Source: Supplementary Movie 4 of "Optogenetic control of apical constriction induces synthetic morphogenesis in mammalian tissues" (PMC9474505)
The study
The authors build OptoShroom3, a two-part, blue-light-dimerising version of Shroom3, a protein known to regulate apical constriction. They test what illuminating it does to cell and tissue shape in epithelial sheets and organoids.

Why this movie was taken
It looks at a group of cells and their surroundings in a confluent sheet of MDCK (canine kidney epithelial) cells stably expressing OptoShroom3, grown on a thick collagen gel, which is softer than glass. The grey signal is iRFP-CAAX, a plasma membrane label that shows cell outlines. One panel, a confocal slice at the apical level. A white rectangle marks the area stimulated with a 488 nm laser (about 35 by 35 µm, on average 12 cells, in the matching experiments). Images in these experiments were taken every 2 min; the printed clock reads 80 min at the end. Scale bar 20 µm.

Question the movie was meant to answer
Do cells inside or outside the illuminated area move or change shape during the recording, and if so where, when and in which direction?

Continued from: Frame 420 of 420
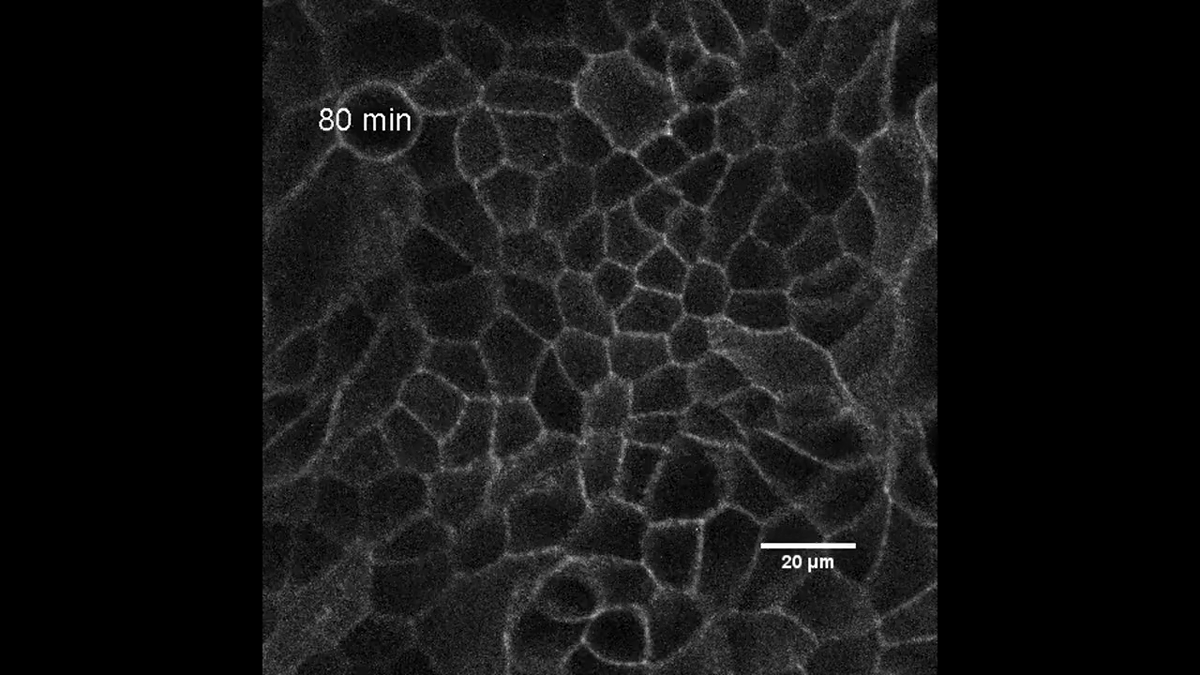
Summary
MDCK cells pull on one another through apical junctions. Blue light should pair OptoShroom3's halves, recruiting Rho kinase and activating myosin at the apex, though none of these molecules is imaged here. The sheet was nearly still through 8 min. The light rectangle is shown from 10 to 68 min. By 12 min neighbours were moving inward, and by 14 min they did so on all sides while lit apices had lost about a tenth of their area. By 28 min that loss averaged about 20%, and the broad neighbour's near end had advanced about 3 µm since 14 min. It gained a little over 1 µm more by the mid-40s, with lit apices near 70% of resting area; then the sheet largely held, probably because stretched cells and anchored collagen balanced the pull. The rectangle was gone by 70 min. The broad neighbour's near end retreated about 1 µm by 72 min and about 2 µm more by 80 min. Recovery was incomplete: lit apices had regained about half of the lost area. An unlit cell above the patch divided meanwhile. Later passes replay this one recording.

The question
Yes, on both sides of the boundary. Inside, all ten apices lying mostly in the rectangle shrink, unevenly and in both directions, to between half and about 80% of resting area; cells well outside keep theirs. Outside, neighbours move toward the patch from 10–14 min (frames 260, 317, 374), further by 28 min (270, 327), and hold to 68 min (290, 358). Inward movement peaks at roughly 4 µm just outside the patch, averaged around it, and about 7 µm at the broad neighbour's near end, and fades over several cell widths. After the light stops, cells move outward from 70 min (301, 306, 420). Opposing directions rule out simple drift. One slice cannot fully separate constriction from tilting, and focus and a nearby division contribute. One recording, without an illuminated control lacking OptoShroom3, supports but does not prove the mechanism.

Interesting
First, the lit apices are only half recovered 10 min after the light stops, and remain 10–15% narrower toward the broad neighbour although their heights have nearly returned. Residual myosin, remodelled cortex or yielded collagen could hold them. In other epithelial cells, light-driven junction shortening becomes lasting only after a minimum activation time (PMC8061695). I am fairly sure of the lag, not its cause. Longer recovery, live myosin imaging, beads in the gel and laser cuts of junctions would help separate these.

Second, cells along the patch edge narrow and recover in step with the lit ones, although several lie mostly outside the rectangle; the small cell beside the broad neighbour is the clearest case. They may respond to partial or scattered light, or tilt: borders just below the patch blur during light and return afterwards. Illuminating only part of one cell, with z-stacks, would test this.

Third, after the unlit cell pinches at 36–38 min, its flanking neighbours meet or nearly meet between the daughters from about 40 min, and this persists to 80 min. Division may rearrange contacts where the light-driven pull mainly reshapes cells. I am moderately sure of the contact. Junction-labelled z-stacks of divisions with and without light would show whether the contact is genuine and depends on the pull.

